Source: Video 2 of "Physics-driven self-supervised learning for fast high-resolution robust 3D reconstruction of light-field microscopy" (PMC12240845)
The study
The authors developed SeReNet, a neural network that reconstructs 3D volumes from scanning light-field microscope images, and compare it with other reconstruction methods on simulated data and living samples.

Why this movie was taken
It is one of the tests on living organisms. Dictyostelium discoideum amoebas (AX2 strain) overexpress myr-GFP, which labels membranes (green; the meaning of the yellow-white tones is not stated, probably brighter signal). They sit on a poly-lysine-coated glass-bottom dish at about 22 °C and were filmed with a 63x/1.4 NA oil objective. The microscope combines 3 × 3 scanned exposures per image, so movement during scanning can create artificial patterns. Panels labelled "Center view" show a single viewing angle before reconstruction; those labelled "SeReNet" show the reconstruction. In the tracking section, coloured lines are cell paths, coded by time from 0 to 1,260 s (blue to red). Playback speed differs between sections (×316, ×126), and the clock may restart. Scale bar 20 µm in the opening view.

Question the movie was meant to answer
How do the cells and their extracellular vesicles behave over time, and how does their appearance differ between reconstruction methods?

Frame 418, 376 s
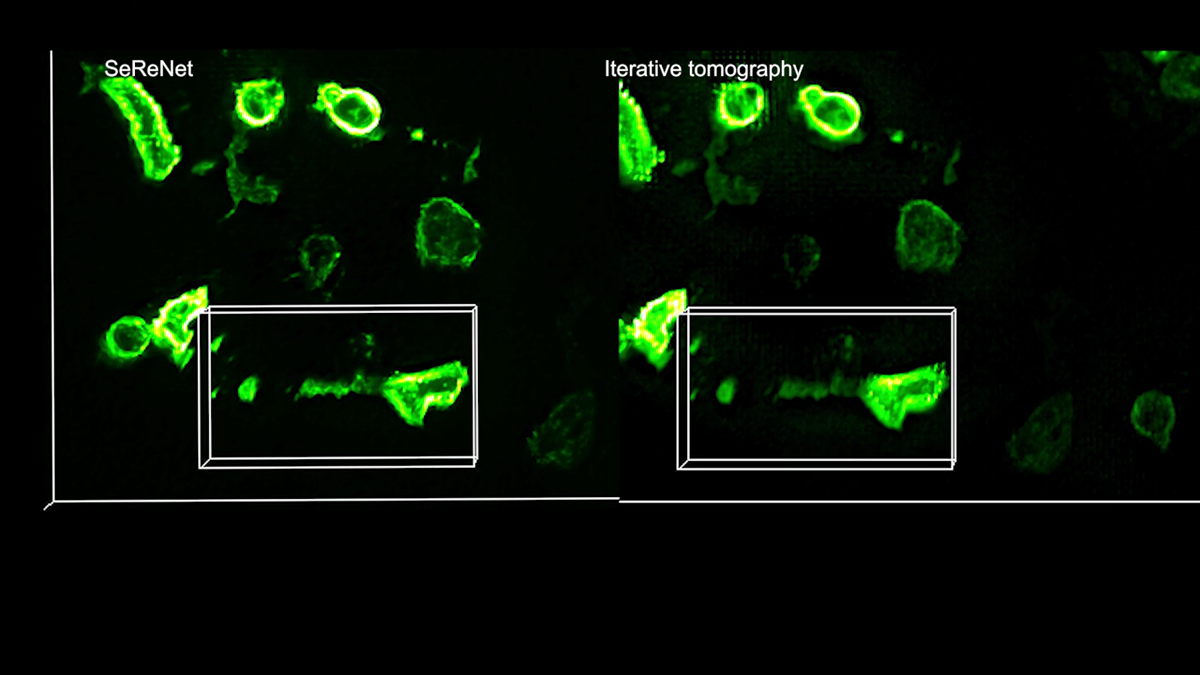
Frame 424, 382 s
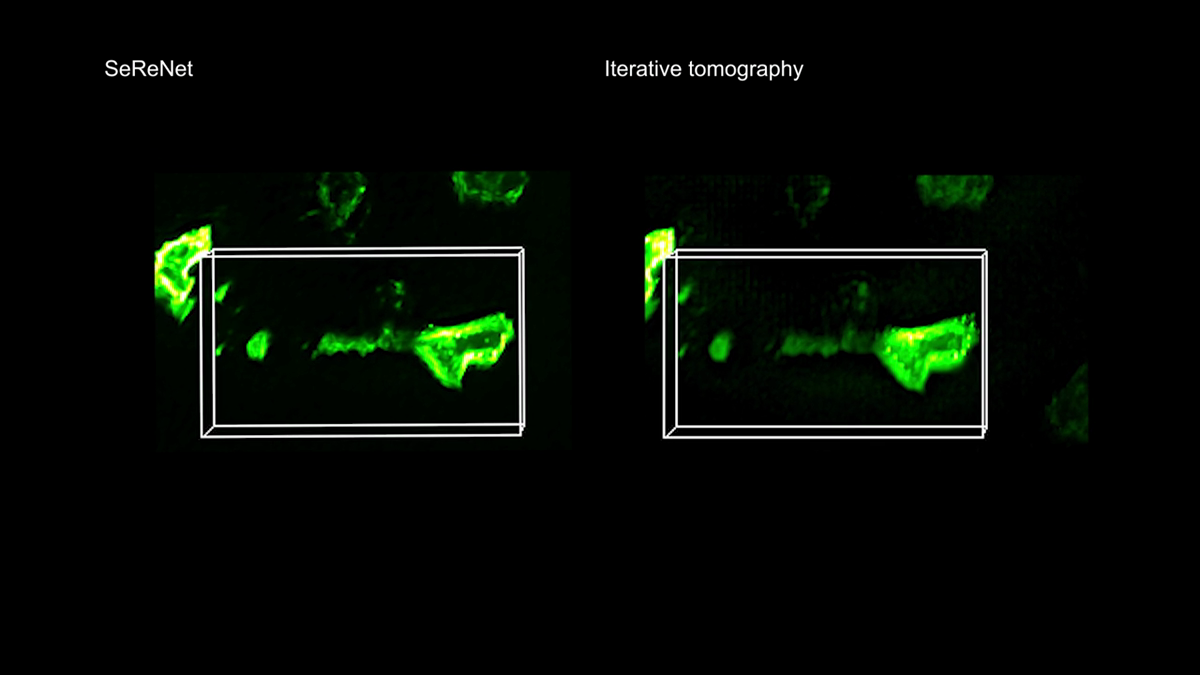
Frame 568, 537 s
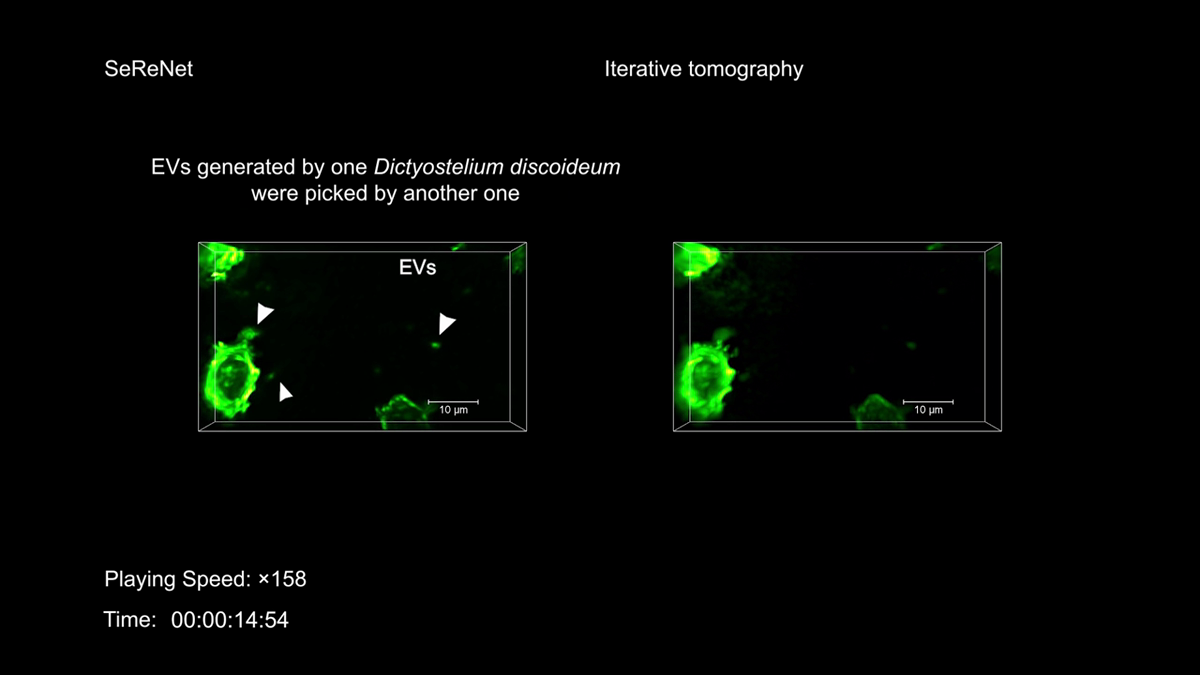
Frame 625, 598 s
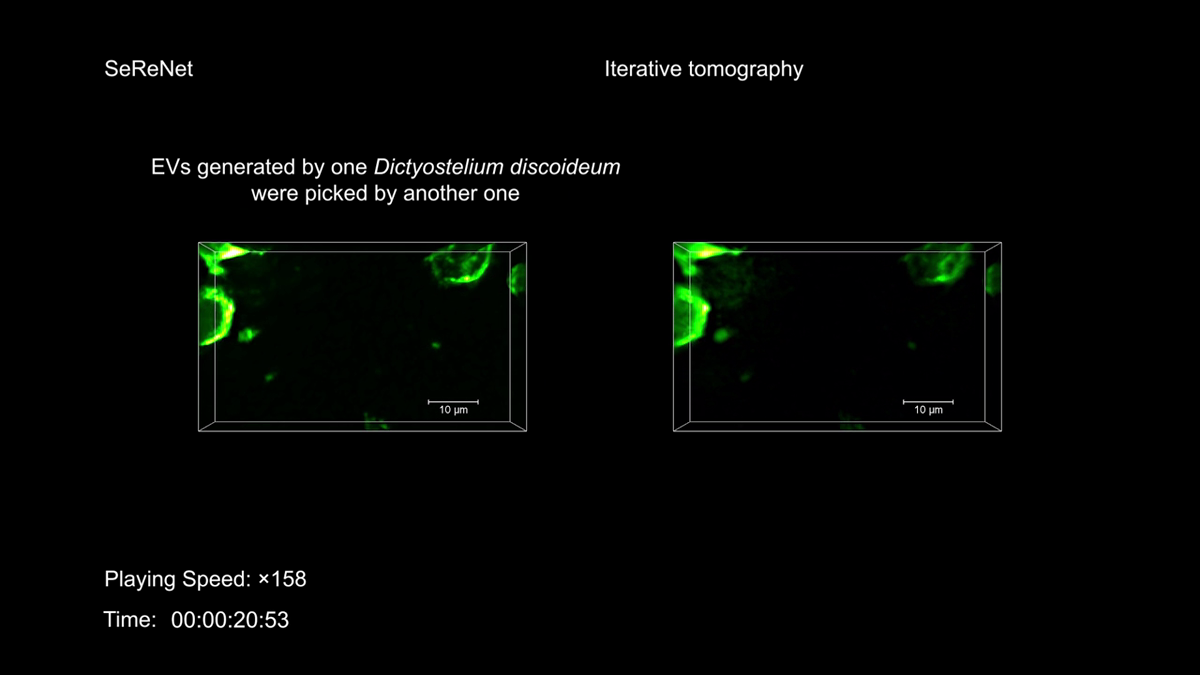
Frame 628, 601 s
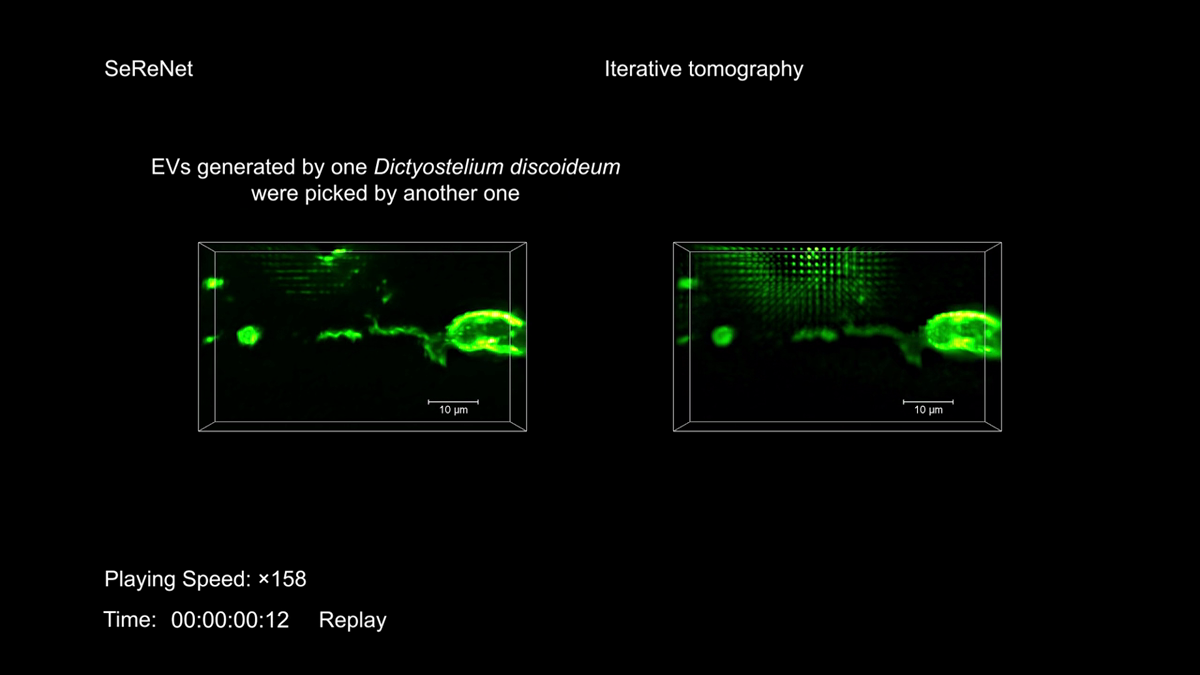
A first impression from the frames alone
The same shed body is ignored when covered or first visited, then taken on a second visit by the dim cell. The frames show a bright cell lying over the body at about 4:12 and leaving it, and a dim cell touching it before 7:00 and leaving it. The dim cell then returns, notches around the body at 10:11-10:17, and has a bright spot inside its outline at 10:48. The body is gone once the cell moves on. If this is phagocytosis, contact is necessary but not sufficient. Inference: engulfment may depend on cell state, on ageing or loosening of the vesicle, on surface ligand exposure, or on chance cup formation. Passing one cell's membrane to another is a possible route for exchanging material.

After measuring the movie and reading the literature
Amoeba drops a shed body, then removes it
In one filmed case, a dim amoeba touched a 3-micrometre membrane body shed by another cell, left it, came back within a minute, moved it and apparently swallowed it, much as amoebae are already known to retry awkward particles.

What is missing comes first: there is no side view and no two-colour label, and this is one body, one cell, one movie. Internalisation is therefore inferred.

Crawling amoebae leave membrane fibres that bead up. Here a fibre end rounds into a body about 3 µm wide. A bright cell passes against it near 4:00 and leaves it. A dimmer amoeba overlaps it from 6:49 to 7:27, its edge bending round the body, and then leaves. The body's position is unchanged. Its total signal falls like that of its neighbour, although its peak contrast falls more, so a slight loss cannot be excluded.

The same cell, followed without a gap, turns back at once. From 9:01 it overlaps the body continuously. The body shifts about half a micrometre by 9:39, while still outside, sits in a notch, and at 10:48 a spot of similar size is enclosed by the outline. The site is empty once the cell moves off. The unreconstructed view shows the same events, and nothing is dropped while the cell stays in the box.

So the observation stands, with one correction: the first visit looks more like an abandoned attempt than indifference. Phagocytosis is the best reading; surface carriage or flattening remains possible. Contact was not sufficient for this body, if the first visit was true contact in depth.

Why the second visit worked is unknown. I counted every contact as a test. The dim cell removed five of eight small beads and left three; of two large bodies it took one, and the bright cell took none of five objects it overlapped. This rules out a tidy size rule. Two small beads vanished during the failed visit, which weakens a general inability of the cell. Loosening is suggested by movement before enclosure, but one small bead was pushed 3 µm and left behind. Chance fits equally well.

The paper reports that a vesicle from one cell was picked up by another. Enlarging Fig. 3e shows that its arrows mark a small bead taken on the first visit; the 3 µm body is visible, left behind and not discussed. Its later loss is marked only in the video. The closest opened precedent is Dictyostelium stalling on, releasing and later succeeding with the same budded yeast (PMC3022777). What remains new is the target: a neighbour's shed body. This is a new case of a known kind. Two-colour mixing with side views, scoring each contact by bead size and attachment, would test for a rule.

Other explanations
1. Carried on the surface, flattened or ruptured, not internalised: 20-25%. For: projection, spot becomes irregular. Against: enclosed, body-sized spot; no later release.
2. Visit 1 was overlap in projection, not touch: about 20% (bright cell: more likely). For: no displacement. Against: edge bends round the body at 7:21-7:27.
3. Change of cell state between visits: open. Weakened because beads b1 and b2 vanished on visit 1.
4. Size limit: weakened. Small beads 5 of 8 taken, large bodies 1 of 2.
5. Loosening from the glass: open. For: the body moves before enclosure. Against: s5 moved and was left.
6. Ageing of the body: no specific sign; slow fading is shared with the left body, peak contrast fell more.
7. Chance of cup formation: fits all counts equally well; cannot be rejected.
8. Reconstruction artefact under 3% (raw view agrees); spontaneous detachment under 5% (it vanishes only while enclosed).

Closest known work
Nearest: PMC3022777 (passages opened). A Dictyostelium cell stalls on and releases two budded yeast; its second attempt on the first particle succeeds by severing it. Same: species, release, later success of the same cell on the same particle. Differs: yeast target, partial ingestion after cutting. What is left as new: the target is a membrane body shed by another amoeba and stuck to glass (one event).
PMC12887596 (opened): Dictyostelium migrasomes round up on retraction fibres and stay put; no uptake described in the text read.
PMC12240845 (source, passages opened): uptake of a shed vesicle stated; failed first visit not.
PMC9023195, PMC11473597 (abstracts only): migrasome uptake by surrounding cells in general. PMC4374526 (abstract only): NF1 limits particle size.

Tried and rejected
Size sorting: rejected as a claim after counting all contacts (small 5 of 8, large 1 of 2). Nibbling on visit 1: integrated signal no worse than neighbour, but peak contrast fell 21-27%, left open. Lasting shift after early contacts: none, within about 0.2 px. Re-release: none in the box to 19:26; tracking section unreadable under traces. First panel offset (480 px) was wrong; 475 px used later. First scale-bar detection failed, second worked. Attempt to follow the bead spot by brightest pixel followed cell edges instead and is not used.

